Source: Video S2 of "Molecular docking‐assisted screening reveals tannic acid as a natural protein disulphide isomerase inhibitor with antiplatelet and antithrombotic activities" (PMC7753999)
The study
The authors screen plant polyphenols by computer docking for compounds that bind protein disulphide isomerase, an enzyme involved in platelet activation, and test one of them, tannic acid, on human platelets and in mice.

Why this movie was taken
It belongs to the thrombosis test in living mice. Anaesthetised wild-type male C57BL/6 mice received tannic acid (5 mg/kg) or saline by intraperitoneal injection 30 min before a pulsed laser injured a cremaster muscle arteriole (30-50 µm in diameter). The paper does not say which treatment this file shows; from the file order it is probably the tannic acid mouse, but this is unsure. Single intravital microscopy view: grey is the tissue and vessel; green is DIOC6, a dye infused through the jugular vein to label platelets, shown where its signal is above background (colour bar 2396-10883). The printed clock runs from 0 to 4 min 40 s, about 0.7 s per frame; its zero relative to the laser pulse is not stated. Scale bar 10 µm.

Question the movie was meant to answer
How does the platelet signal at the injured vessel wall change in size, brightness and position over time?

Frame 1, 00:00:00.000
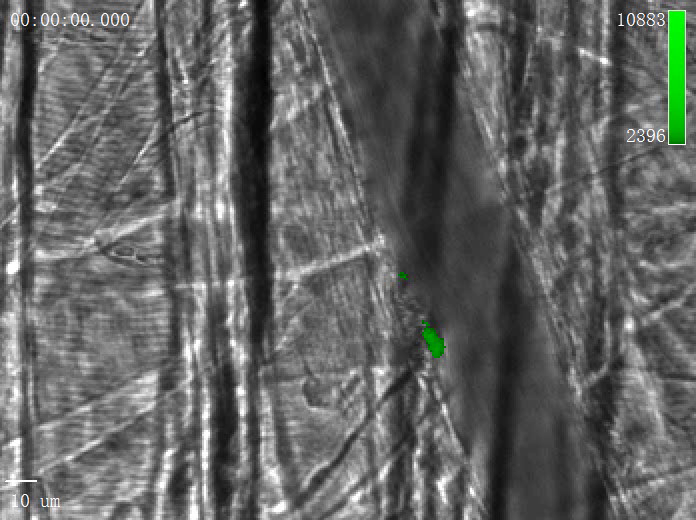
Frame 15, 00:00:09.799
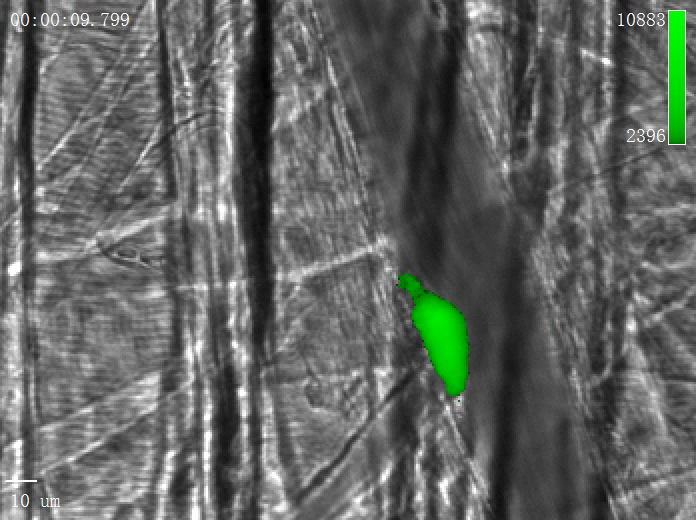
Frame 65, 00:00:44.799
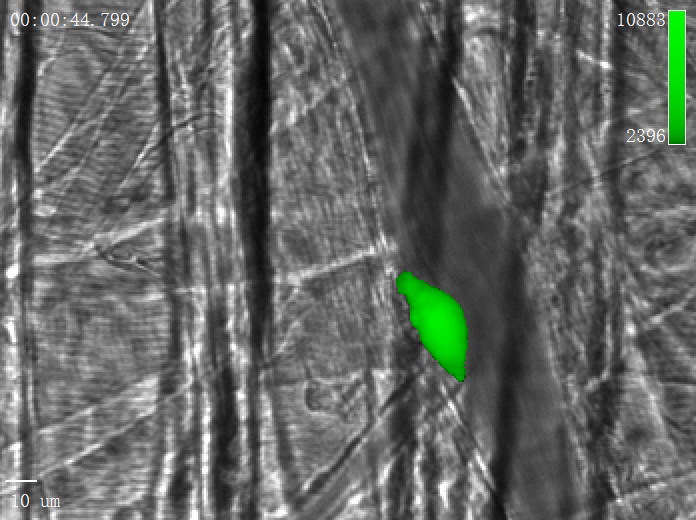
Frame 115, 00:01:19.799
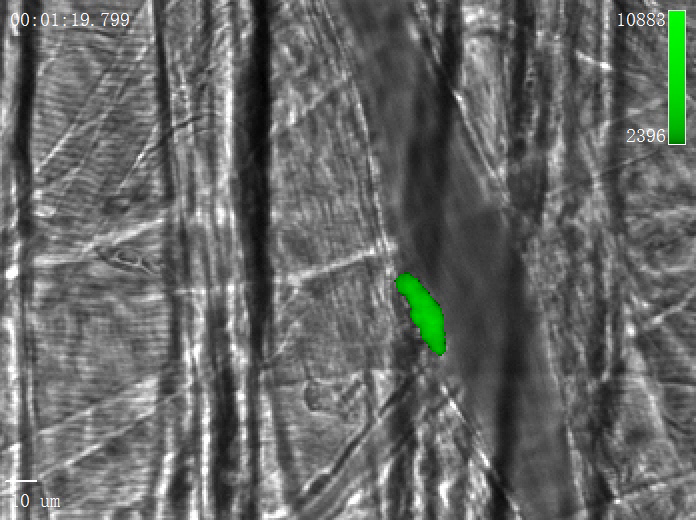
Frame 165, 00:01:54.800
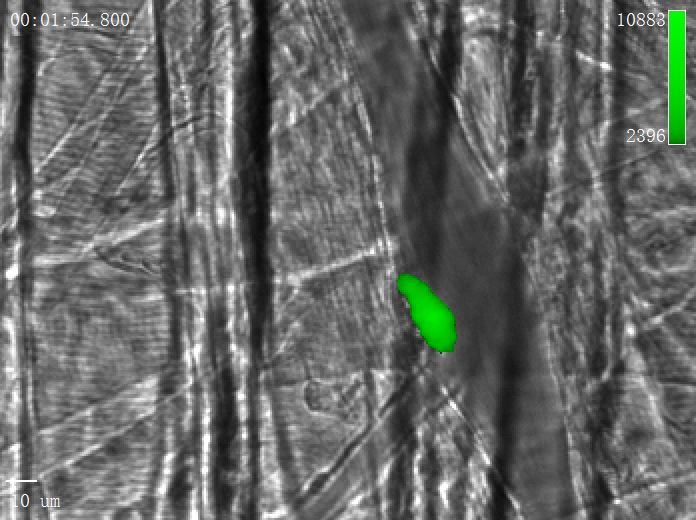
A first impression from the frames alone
The injured arteriole constricts strongly, fastest while the thrombus switches from growth to loss. Seen: both walls move inward. By the notes' measurements the upstream lumen narrows from about 44 to 33 µm in the first minute and to about 27 µm by the end, and the downstream lumen from about 42 to 30 µm, while nearby muscle fibres stay in place and sharp. Known: activated platelets release thromboxane A2 and serotonin, which contract smooth muscle, and heat injury can also trigger spasm. Inference: constriction may change shear on the thrombus just as it begins to shrink, so a vascular response could cause or add to a regression that would otherwise be credited to weak platelet bonds. The background treats the vessel only as a site for platelet counting. The notes say the paper's other movie shows no comparable narrowing.

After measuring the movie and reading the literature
Injured arteriole narrows around, not at, the clot
After a laser injury, one small mouse artery squeezed down by roughly a third on both sides of the clot but hardly at the clot itself, while the one other filmed artery narrowed only slightly and briefly, and its clot shrank as that artery was relaxing again.

What could not be tested comes first. There is no pre-injury baseline, no blocker, no focus stack and one mouse per arm, and flow cannot be read at 0.7 s per frame. So the cause of the narrowing, its effect on shear and any drug effect remain open.

The narrowing itself is real in the one tannic acid movie. After aligning on the surrounding muscle, wall-to-wall distance averaged over three flanking sites falls from about 42 to 32 µm in the first minute and to 26 µm by the end. A backward tracker finds narrowing at 7 of 7 upstream and 5 of 5 downstream positions, 5 to 17 µm. An earlier tracker gave less, 4 to 11 µm, so the size is less certain than the direction. Static fibres stay in place and static tissue stays equally sharp.

Two details change its meaning. The narrowing flanks the thrombus: beside it, 5 of 6 positions change by less than 1 µm, though the overlay allows 2-3 µm by eye. The laser may have disabled the muscle there, or a side branch just above may tether the wall; one vessel cannot decide. And the timing is later than stated: platelet area peaks at 25 s, while constriction is fastest near 45 s, well into the loss.

The vehicle movie, so identified by Figure 6D, corrects my first version. It too constricts, at 5 of 5 levels, but only by 2-3.5 µm, lowest near 45 s, and then recovers. A shared time in two of two movies favours a response to injury over chance vasomotion, though the clocks' zero is unstated. Its thrombus halves between frames 108 and 180, while that vessel is relaxing. Regression therefore does not need progressive constriction. The larger thrombus also came with the weaker constriction, which speaks against a simple dose of platelet mediators, without excluding them.

A correlation between the rates of constriction and loss after the peak (r about 0.6) is one movie with overlapping trends, and narrowed flanks could still change flow past the thrombus. The first reader's causal suggestion is thus possible but unsupported.

The paper reports a starting diameter range and fluorescence only. The nearest work I opened describes constriction within 10 minutes of laser injury to brain capillaries. What is left as new is one cremaster arteriole with strong flanking constriction and a spared thrombus segment: a new case of a known kind. Its practical value is as an uncontrolled variable, since calibre behaved differently in the two example movies.

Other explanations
1) Focus change through a round vessel, about 6%: for, wall lines become clearer with time; against, static sharpness is steady and displacement is graded along the vessel, 10-17 µm upstream to about 0 beside the thrombus. A focus stack is missing and cannot be run. 2) Drift or muscle movement, about 2%: against, static fibre traces and tissue blocks. 3) Vasomotor change unrelated to the injury (anaesthesia, superfusate oxygen or temperature), about 20%: site A is already narrowing in the first frames; no baseline. 4) Platelet vasoconstrictors, about 20%: vehicle thrombus is larger (9,564 vs 5,688 px, different display scaling) yet its constriction is smaller, and the contact segment narrows least; the laser may have disabled that segment, so not excluded. 5) Tannic acid changing vessel tone: untestable with 1 versus 1. 6) Sparing caused by tethering at the side branch just above the thrombus, or by tracking static tissue beside the wall, rather than by laser damage: not excluded.

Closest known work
Nearest opened: PMC11406265 (passages read): two-photon laser injury of brain capillaries, "initial microbleeds followed by hyperacute constriction within 10 min", and lasting constriction of upstream vessels after regression. Same: focal laser injury, fast constriction, constriction away from the injury. Differs: brain capillary, rupture, no thrombus time course. Left as new: a cremaster arteriole followed at 0.7 s, with narrowing on both flanks and little at the thrombus. PMC7176859 (passages): same cremaster laser/DIOC6 assay; passages report thrombus fluorescence, not calibre. PMC3788741 (passages): cremaster laser thrombi plus simulation in a fixed cylinder. PMC5802762 (passage): names smooth-muscle vasoconstriction as missing from its bleeding device. PMC7664321 (passage): review of intravital platelet assays; my search words found no discussion of constriction. PMC7431600 (abstract only): conducted constriction several hundred µm along afferent arterioles.

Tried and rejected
My first claim that the vehicle vessel shows no trend was wrong. Loose ridge tracing jumped between wall lines in both movies; in the vehicle it gave values from 28.9 to 34.6 µm at one level, so a check widths are not used. Vehicle level y400 and some lumen seeds in a check give jumps of 8-13 µm because they track the dark band, shed platelets or lumen, not walls. Lumen flicker as a flow proxy was uninformative. One displacement script failed on a software argument and was rerun. No repeated frames; large jumps at frames 173-175 and 326-328 are stage movement. Ten literature searches found no direct match.

